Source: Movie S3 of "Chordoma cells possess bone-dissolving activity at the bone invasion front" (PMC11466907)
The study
Chordoma is a rare, slow-growing malignant tumour of the axial skeleton that destroys bone. The authors use patient specimens and cultured chordoma cells to ask whether the tumour cells share features with osteoclasts, the cells that normally resorb bone, and whether they respond to RANKL, the cytokine that drives osteoclast formation.

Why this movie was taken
It is one of three example live recordings of JHC7 cells, a human line from a sacral chordoma, cultured on glass-bottomed dishes with RANKL (100 ng/mL according to the methods). Single panel: cells in grey transmitted light, nuclei in cyan (Hoechst, loaded before imaging). Red asterisks and any red text were added by the authors to mark cells of interest. The methods give 2 frames per hour over 100 h on a confocal microscope; this clip appears to be an excerpt and no clock is visible in the frames supplied. Some frames may be repeated. Scale bar 50 µm.

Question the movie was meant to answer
How do individual chordoma cells and their nuclei behave over time in the presence of RANKL, alone and in relation to their neighbours?

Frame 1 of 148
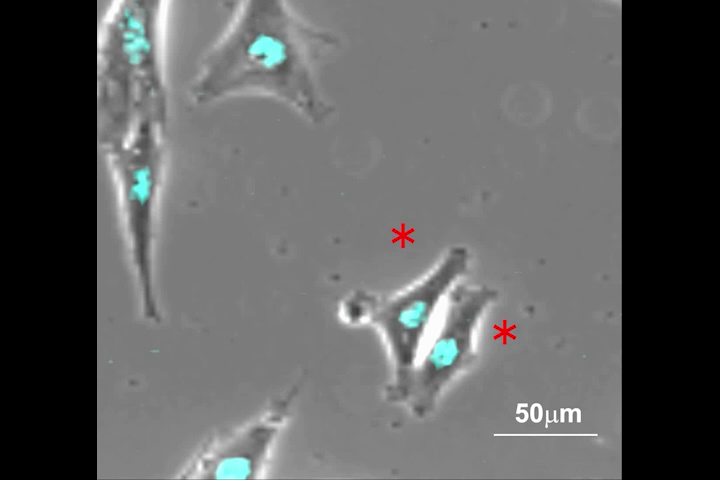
JHC7 chordoma cells are adherent tumour cells that pull themselves across the glass through actin-rich protrusions and focal contacts, and normally carry one nucleus that is duplicated and shared out at each division. Osteoclasts are built differently: in the monocyte lineage, RANKL signals through RANK to NFATc1, which switches on fusion genes such as DC-STAMP, and mononuclear precursors merge into multinucleated, bone-resorbing cells. The experiment asks whether chordoma cells given RANKL do anything comparable. Hoechst labels DNA, so nuclei can be followed as cells meet, divide or possibly merge; a cell could also gain a second nucleus by failing cytokinesis, so its history matters more than its final count.

At the start, the culture is sparse and the cells are spread and in interphase, with spindle or multipolar bodies and concave edges stretched between anchored tips, a sign of contractile tension. The two marked cells each hold a single compact nucleus roughly 13 µm across. They lie side by side, separated along most of their length by a bright phase halo, but close together and perhaps touching at one end. They may be recent sisters or cells that met by migration. A small rounded body, either a bleb or a cell remnant, adjoins one of them. No membrane marker is present, so contact cannot yet be distinguished from cytoplasmic continuity.

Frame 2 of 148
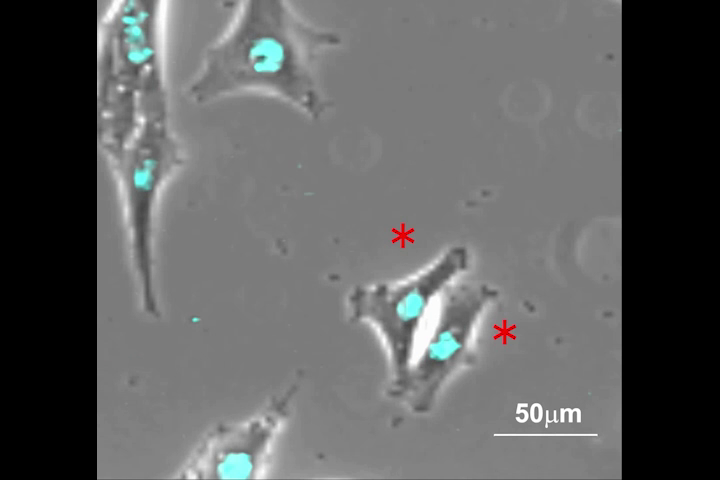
The upper marked cell has replaced the rounded body at its side with a broad, flat protrusion that has a dark, ruffled-looking edge, so that arm is now spread on the glass. The body was therefore more likely a bleb or rounded-up protrusion of this cell than a remnant, although a remnant that drifted off or was taken up cannot be excluded. Blebs are pushed out by cortical pressure where membrane detaches from actin. Regrowth of the cortex, followed by Rac- and Arp2/3-driven actin assembly, would probably give a flat lamella like this one, with new adhesions holding the three-pointed shape under tension.

The two marked cells otherwise hold their positions, still parted by the bright cleft and close at their lower ends. Each keeps one nucleus. The slightly altered Hoechst outlines fit small nuclear movements and uneven signal, with no sign of mitosis or of nuclei being pooled. The cells are adjusting their footholds as neighbours, with no evidence of merging.

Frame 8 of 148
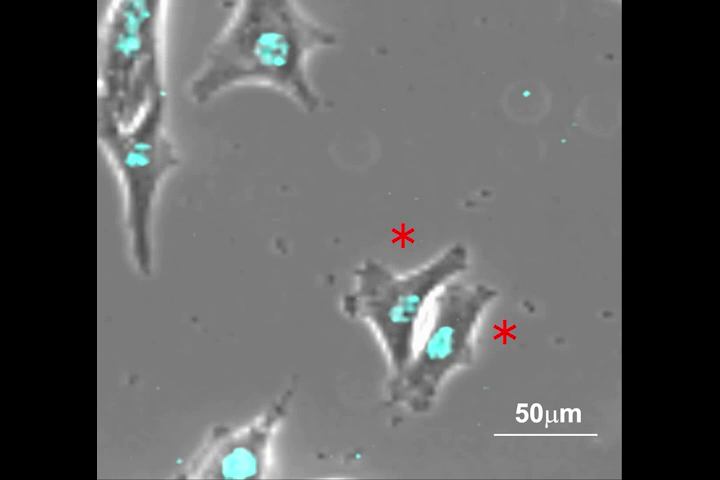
The long spindle cell beside the unmarked triangular cell is moving its body forward and then letting go of its rear. Its nucleus shifts about 10 µm away from the tapering tail first, and the tail tip shortens by roughly 20 µm mostly at the end of the interval. This order fits myosin II tension building along the tail until its rear adhesions gave way, though I cannot see the adhesions. Further along the same spindle the Hoechst signal is longer and splits into two clusters, and a bright cleft now shows more clearly between them and the nucleus nearest the tail. At least two closely packed cells probably share this outline, but a cell with more than one nucleus is not excluded.

The upper marked cell widens its outer arm into a ruffled lobe pointing away from its partner, probably by new actin assembly. The pair keeps its cleft, with lower ends still touching or overlapping, and one nucleus each. The patchier Hoechst in the upper cell is probably uneven signal, since other nuclei fluctuate similarly and the cell has not rounded for mitosis.

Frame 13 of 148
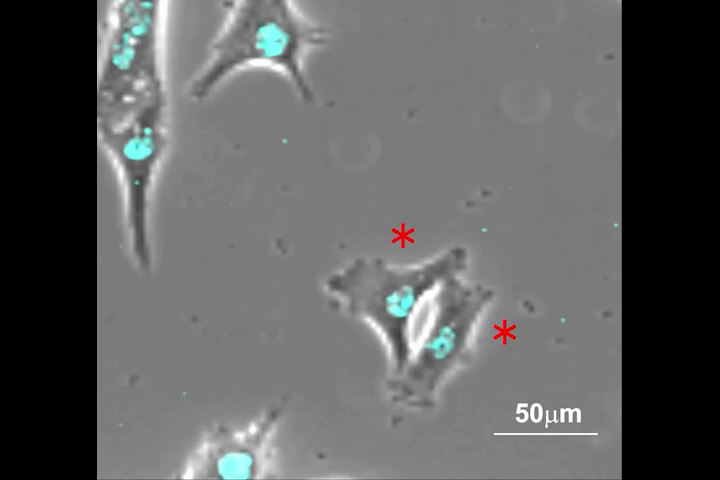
The unmarked triangular cell is pulling its body away from two anchored feet. Its concave rear edge rises by roughly 10 µm and the nucleus shifts the same way by about 4 µm, while both foot tips barely move and the legs between them thin. This fits an actomyosin arc contracting between adhesions that still hold, the stage before a rear lets go.

In the adjacent spindle, the tail now holds and the nearer nucleus edges toward its companion. The bright cleft between those nuclei has broken up into granular, vesicle-like texture. Closer packing or overlap of two cells could hide it; fusion is possible but unproven without a membrane marker.

The upper marked cell pushes its outer lobe about 10 µm farther, then roughly holds it. The pair now seems to touch above as well as below, enclosing a lens-shaped gap. Each cell keeps its own nucleus, so contact is growing without evidence of merging.

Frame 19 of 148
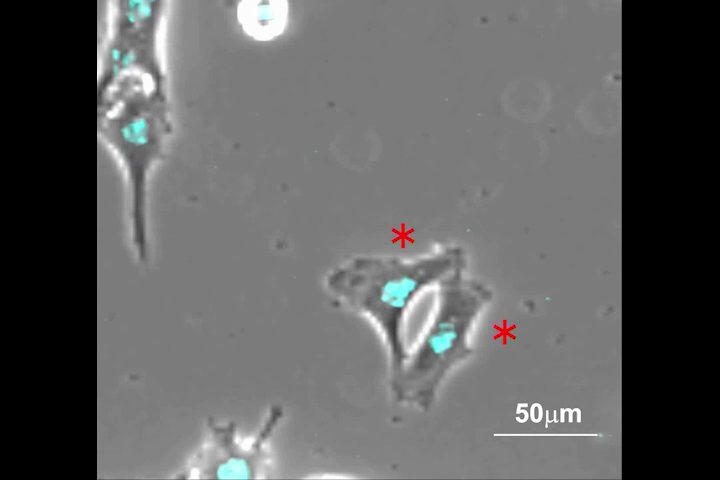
The unmarked triangular cell gives up its grip on the glass and rounds up, most likely to enter mitosis. Its two legs first thin and its concave edge loses its smooth arc. The body then pulls abruptly into a bright, steep-sided mass with a fine strand still trailing, and finally into a sphere about 25 µm across including its halo. In other adherent cells, CDK1 drives focal adhesions apart while RhoA and myosin II stiffen the cortex, making room for the spindle. The smaller, denser-edged Hoechst signal would fit condensed chromatin, but no metaphase plate is resolved, so detachment or early death remains possible. The pull I read as migration at frame 13 may have been the start of this rounding.

The long spindle now resolves into three nuclei in a row. The far pair draws apart to roughly 20 µm, so their overlapping signals become two distinct clusters, while the nucleus nearest the tail moves roughly 8 µm toward the middle one. Bright bodies between these last two form a curved border, either large vacuoles, which chordoma cells often carry, or a reappearing cleft; this weakens the case for fusion.

The marked pair stays joined at both ends around a slightly wider gap, one nucleus each.

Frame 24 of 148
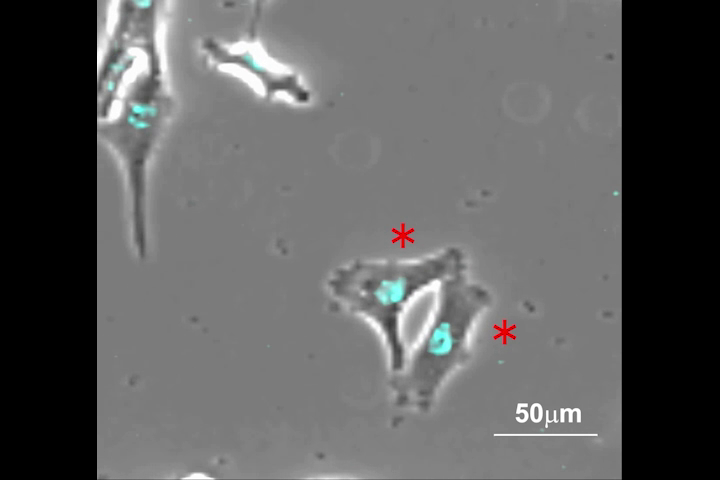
The rounded cell has very probably divided, which favours the mitosis reading over death at frame 19. A second bright rounded body appears pressed against it, each with compact Hoechst signal, as expected of sisters after furrow ingression. The visible one then respreads into a two-ended cell nearly 60 µm long with one nucleus. In other cells, falling CDK1 activity after anaphase lets adhesions reform and cortical tension relax. A thin strand still runs from it toward where the other body lay, probably an intercellular bridge awaiting abscission, though a retraction fibre is possible.

The cell at the lower edge collapses within one imaging step from a spread body with horn-like arms into a smooth, bright, rounded mass with small, compact Hoechst signal. This resembles the mitotic rounding just seen, but the cell then mostly leaves view, so retraction or migration is not excluded.

In the spindle, the bright bodies resolve into a long oblique cleft separating the middle nucleus from the one nearest the tail, favouring packed cells over vacuoles or fusion, while the farthest nucleus passes out of view. The marked pair keeps its gap and one nucleus each.

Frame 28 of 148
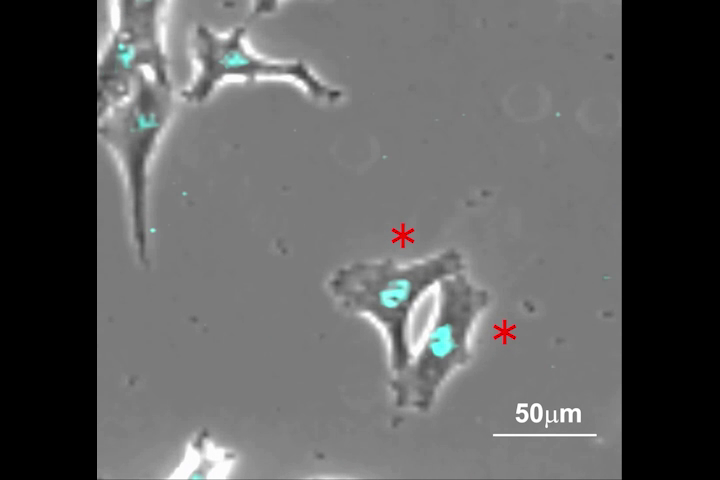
The daughter cell is rebuilding its adhesions and leaving its rounded post-mitotic state. It first sends out a new foot at one end, then flattens into a body with several arms, and its bright halo thins as it loses height. Rac-driven protrusion and new adhesions at the tips probably power this. The strand toward its sister persists through the first step and is then gone, while a cell foot, probably the sister's, appears just beyond. This fits abscission of a bridge, but a withdrawn retraction fibre would look the same.

The rounded cell at the lower edge comes back into view with Hoechst signal and pushes out a new protrusion, so it is alive and respreading. Whether it divided remains hidden.

In the spindle, the cleft shrinks while the two nuclei draw about 10 µm apart, so tighter contact is not bringing nuclei together.

The marked cells narrow their gap as the upper cell's leg broadens. A faint line at their upper contact suggests a remaining boundary, and each keeps one nucleus.

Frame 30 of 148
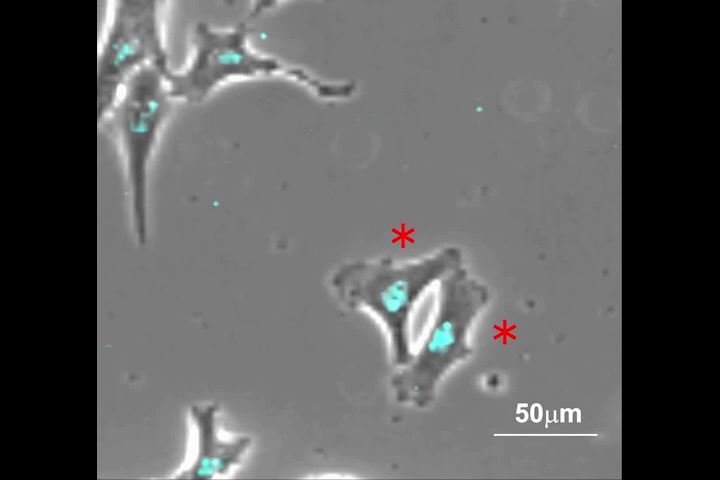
The lower spindle cell is now showing its own front end, which settles much of the earlier doubt: a rounded, bright-edged border caps it between the two Hoechst clusters, so these are very probably two cells that overlapped rather than one binucleate cell. Its tail tip comes in by roughly 9 µm while the nucleus moves forward only slightly, consistent with actomyosin tension pulling the rear off its adhesions.

The respreading daughter broadens its near foot until it meets or overlaps the spindle's shoulder. Its opposite arm reaches a few micrometres farther but becomes thin and beaded, probably because cytoplasm is being drawn toward the better-spread side while the tip stays attached. The cell at the lower edge extends two arms and brings its nucleus into view, continuing its recovery.

The marked pair keeps its gap and its two separate nuclei. A bright line beneath the upper cell's leg suggests a boundary at the lower contact too, so touching has not visibly led to merging.

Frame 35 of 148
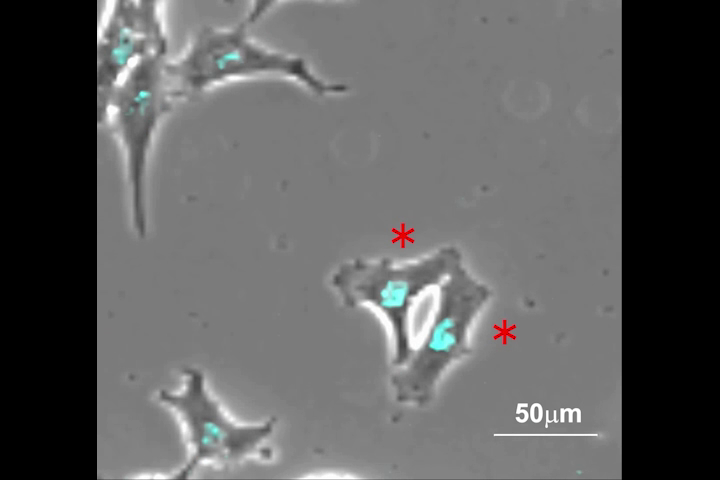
The cell at the lower edge is migrating into the culture after respreading. Its leading arm advances roughly 17 µm in two steps and forks at the tip, while its nucleus follows by about 15 µm and a thin process trails behind. Actin assembly probably drives the forked front, with myosin II tension bringing the nucleus along. Its one nucleus, now fully in view, shows a small, patchy Hoechst signal far below the large, bright one it had before rounding. The triangular cell's daughter shows the same drop, so this cell probably divided too, with a sister hidden beyond the edge.

The daughter cell is becoming polarised toward the spindle. Its near side flattens into a broad lamella over or against the spindle's shoulder, while its far foot narrows to a thread and the arm's base fills out. This supports cytoplasm draining back from a tip that is still attached.

The lower spindle cell moves its nucleus about 7 µm forward, and the tail tip follows by only about 4 µm. A bright oblique cleft still parts it from its neighbour, supporting two cells sliding past each other.

The marked pair's gap shortens slightly at its upper end, suggesting extended contact, yet each cell keeps its nucleus and merging remains unsupported.

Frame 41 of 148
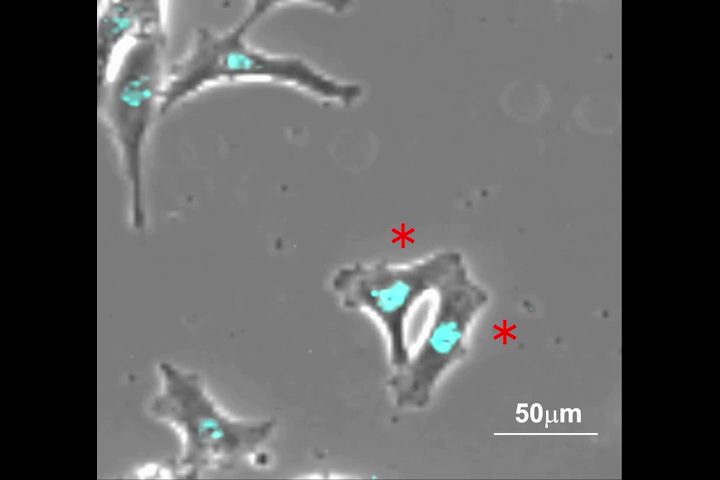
The daughter cell has reversed its polarity. It draws the broad lamella over the spindle's shoulder into a narrow, pointed foot, while its far arm thickens and the thread-like tip, which had stayed attached, is refilled into a blunt, spread foot. The nucleus follows about 5 µm that way. Contact may have suppressed Rac locally, as in contact inhibition of locomotion elsewhere, but this movie cannot show that. Its third arm meets the pointed foot of the cell at the upper edge, probably its sister, and the two form one continuous dark strand. Either they have touched again after parting or a very thin bridge between them has refilled.

The two spindle cells are moving apart: the lower one has a smoother, rounded front, a wide bright cleft opens beside it, and the upper nucleus moves roughly 13 µm away. This strongly favours two unfused cells.

The cell at the lower edge fills the fork between its leading arms into one pointed front, while its nucleus stalls.

In the marked pair, the bright slit at the upper contact disappears, suggesting tighter apposition or overlap. Fusion remains unproven, since the gap persists and the nuclei stay about 30 µm apart, one on each side.

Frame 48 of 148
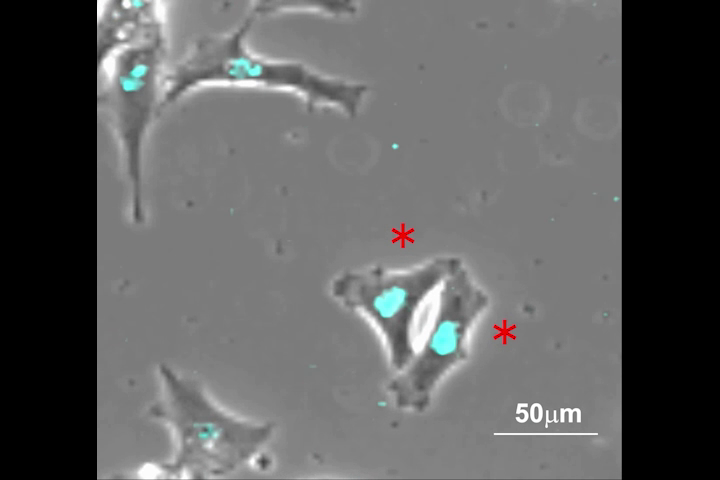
The upper marked cell is filling out its narrow leg into a broad wedge, probably by actin-driven spreading between adhesions that stay put, since its outer tips barely move. This presses in on the lower half of the gap, while the gap's upper end sharpens and reopens as a bright slit into the contact region. The tight apposition I inferred at frame 41 was therefore temporary, or the slit was simply unresolved, and its return argues against fusion there. Each cell keeps one nucleus, still about 30 µm apart; their smoother Hoechst outlines probably reflect signal or focus.

The daughter cell keeps its reversed polarity: its far arm thickens, its nucleus follows by about 4 µm, and the foot finally forks into two tips. Its third arm still reaches the foot of its probable sister at the upper edge. The lower spindle cell moves its nucleus roughly 8 µm forward and its tail about 3 µm, narrowing the cleft as its neighbour's nucleus moves away. Its Hoechst signal turns two-lobed, but only after appearing mostly compact, so this is not evidence of a second nucleus. The cell at the lower edge flattens without clear nuclear advance.

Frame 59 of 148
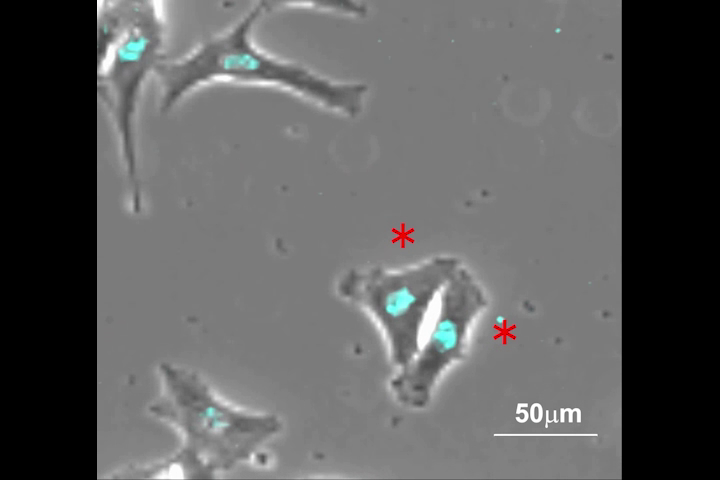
The lower spindle cell is hauling its nucleus forward while its rear stays largely anchored. The nucleus advances about 14 µm, but the tail tip follows by only about 5 µm, so the cell thins and its tail stretches, storing tension as it did before the rear release at frame 8. Its Hoechst signal returns from two lobes to one irregular cluster without division, supporting a single nucleus with uneven signal.

In the marked pair, the gap narrows first, its grey centre vanishing as the opposing edges close in. The upper cell then draws its outer lobe back about 3 µm and its nucleus moves about 4 µm toward its partner. Actomyosin pulling toward the contact could do this. The nuclei are now roughly 27 µm apart, but the gap still separates them, so this is closer apposition, not demonstrated fusion.

The daughter cell remains stretched between fixed feet, its lower edge bowing inward under probable contractile tension. The cell at the lower edge extends one arm slightly; its faint Hoechst signal makes nuclear movement uncertain.

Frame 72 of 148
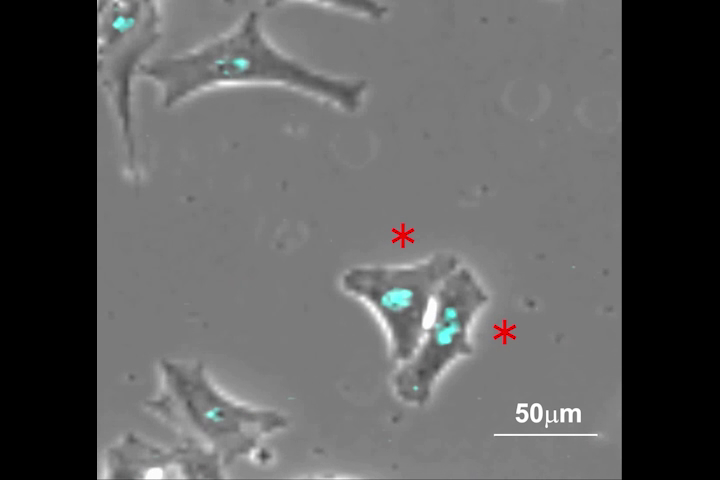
The marked cells are zippering their facing edges together while keeping a boundary between them. Their gap closes from about 32 to 16 µm long, from its lower end first and then from its upper end, which briefly reopens before closing again. A bright, beaded seam runs above and below what remains, with the beads probably small pockets trapped between the membranes. Adhesion such as cadherin binding might hold such a contact, though it is unlabelled. The persisting seam argues against fusion along that length. The nuclei stay about 28 µm apart, and the second cell's lobed Hoechst signal fluctuates too much to indicate division or a second nucleus.

The lower spindle cell now releases its stretched rear, as frame 59 suggested: its nucleus advances about 12 µm first, then the tail retracts about 17 µm, mostly at the end, leaving a faint strand.

The daughter cell extends its near foot toward the spindle and finally draws its upper arm away from the foot of its probable sister. Their thin contact, held since about frame 37, ends without merging.

Another flat, ruffled cell enters behind the lower-edge cell; it might be the hidden sister, but its origin was out of view.

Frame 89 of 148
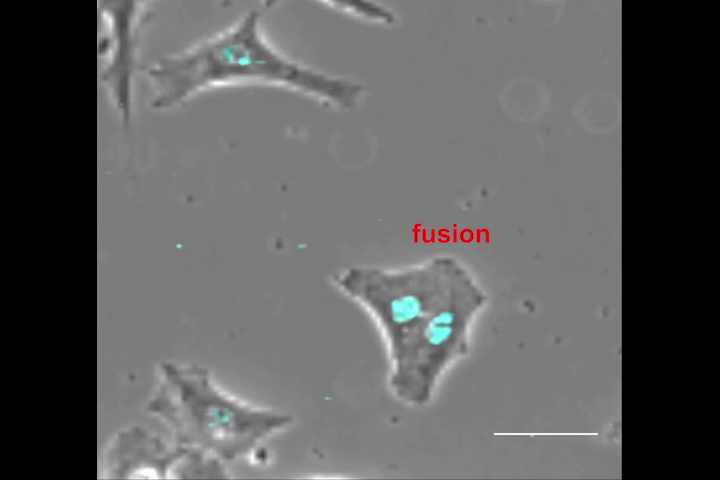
The two marked cells have very probably fused into one binucleate cell, as the authors' label states. A shorter gap and beaded seam still part them at first, and the gap partly lengthens again as a bright slit. Then it vanishes within one imaging step, about half an hour, leaving only a trace at the upper contact that is gone in the current frame. Texture now runs unbroken between the nuclei, and the notch at the lower junction has smoothed into one contour. The nuclei draw from about 28 to 19 µm apart without mitotic rounding. The first half of that approach comes while the gap is still visible, mainly as the upper nucleus moves toward it, though its patchy Hoechst makes that position approximate; the rest follows the loss of the boundary.

This fits fusion pores opening across a tight contact and widening until the cytoplasm is shared, with the cytoskeleton probably then gathering the nuclei. The fusogen is unknown. Overlap could hide a boundary, and if these were sisters, a leftover bridge could have reopened. A role for RANKL cannot be judged without a control.

The lower spindle cell carries its body out of view, its tail following by about 25 µm.

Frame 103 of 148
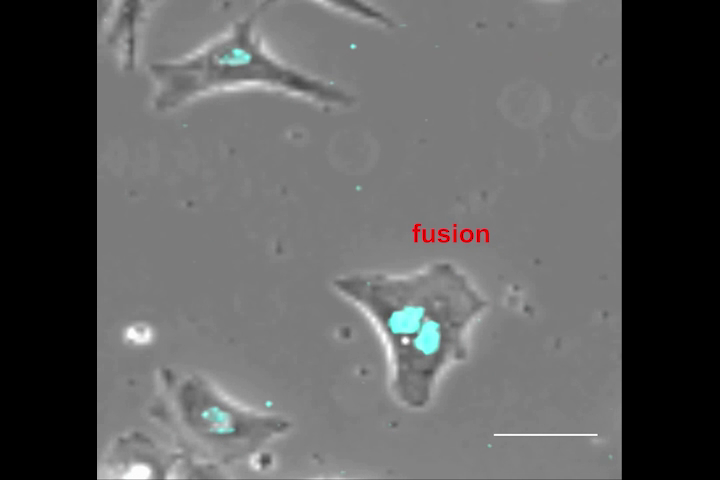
The fused cell is gathering its two nuclei into a central pair, which strengthens the case for shared cytoplasm. They close from about 19 to 14 µm apart, mostly in the first half of the interval, and then stay almost touching. Both move toward the lower middle of the cell, through the region where the seam lay, and no boundary reappears. In other fused cells, dynein and microtubules pull nuclei toward shared centrosomes; that may be happening here, though actomyosin could also push them. Their Hoechst outlines touch or overlap but remain two, so the cells have merged without visible nuclear fusion. A bright granule in the notch between them is probably a vesicle or vacuole.

The outer feet barely move, so the nuclei are repositioned inside a cell still anchored at its old adhesions. The daughter cell tapers its far foot, and the lower-edge cell finally draws in its broad flank, while both keep single, flickering Hoechst clusters and show no sign of fusing.

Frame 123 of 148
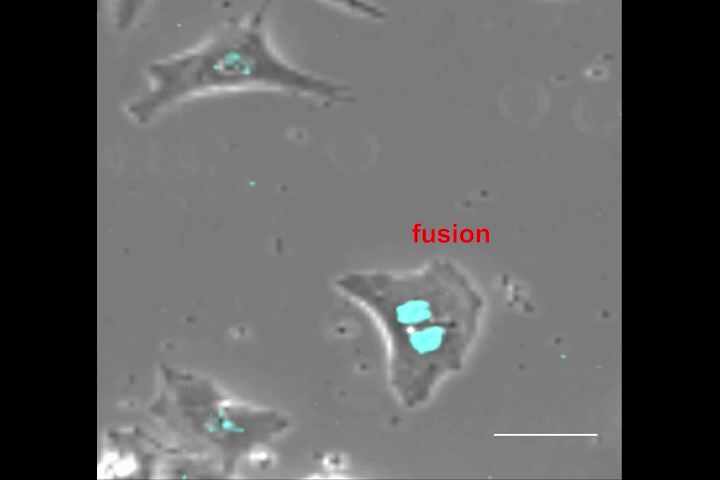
The fused cell is now turning its nuclear pair while keeping the nuclei close together, as expected if both sit in one shared cytoplasm. The pair's axis rotates by roughly 25°, mostly in the second half of the interval. The nuclei first stay pressed together, then part slightly, with their centres still about 14-15 µm apart. The narrow gap confirms two separate nuclei, so their earlier overlap was not nuclear fusion. Microtubule motors or actomyosin flow could provide the torque. A bright granule, probably a vesicle, lies in the gap beside a short dark strand, perhaps an organelle. The strand does not cross the cell, so it is weak evidence for a returning boundary.

The same cell fills the concave flank beside its outer lobe into a smooth, convex lamella and narrows its lower foot, so it is remodelling as one unit.

The daughter cell pushes its splayed foot about 14 µm farther in a late step, with its nucleus nearly still. The lower-edge cell barely moves but gains a bright, vacuole-like body beside its nucleus.

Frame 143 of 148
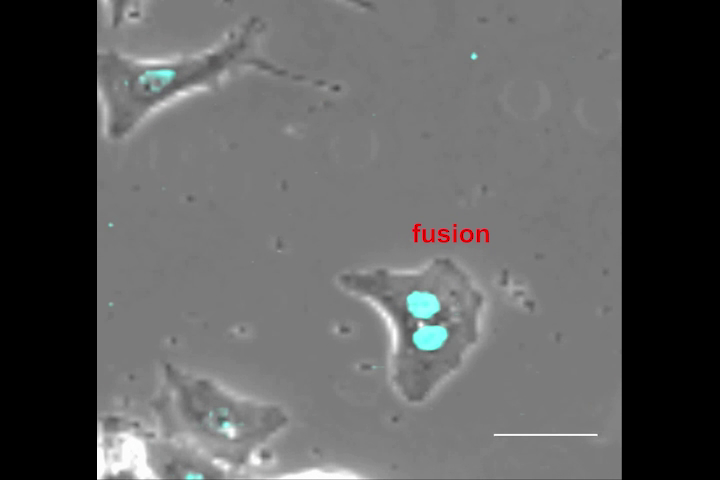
The fused cell keeps its two nuclei as a stable pair in one cytoplasm. They touch at first, then part to about 16 µm between centres while the pair keeps turning, by roughly 15°, with the upper nucleus doing most of the moving. Small bright granules, probably vesicles or vacuoles, occupy the gap. Microtubule motors and organelles caught between the nuclei could set this spacing. The dark strand no longer stands out and no seam returns, which weakens the case for a re-forming boundary. The outer feet barely move, so nuclear movement continues without the cell travelling.

The daughter cell now migrates in a clear sequence. Its broad end advances first, then its nucleus travels roughly 38 µm, mostly in the middle of the interval. Its rear arm finally drains into a beaded thread whose tip has moved only about 5 µm, consistent with myosin-driven forward transport while rear adhesions hold.

The lower-edge cell stays put. Neither cell shows signs of fusing.

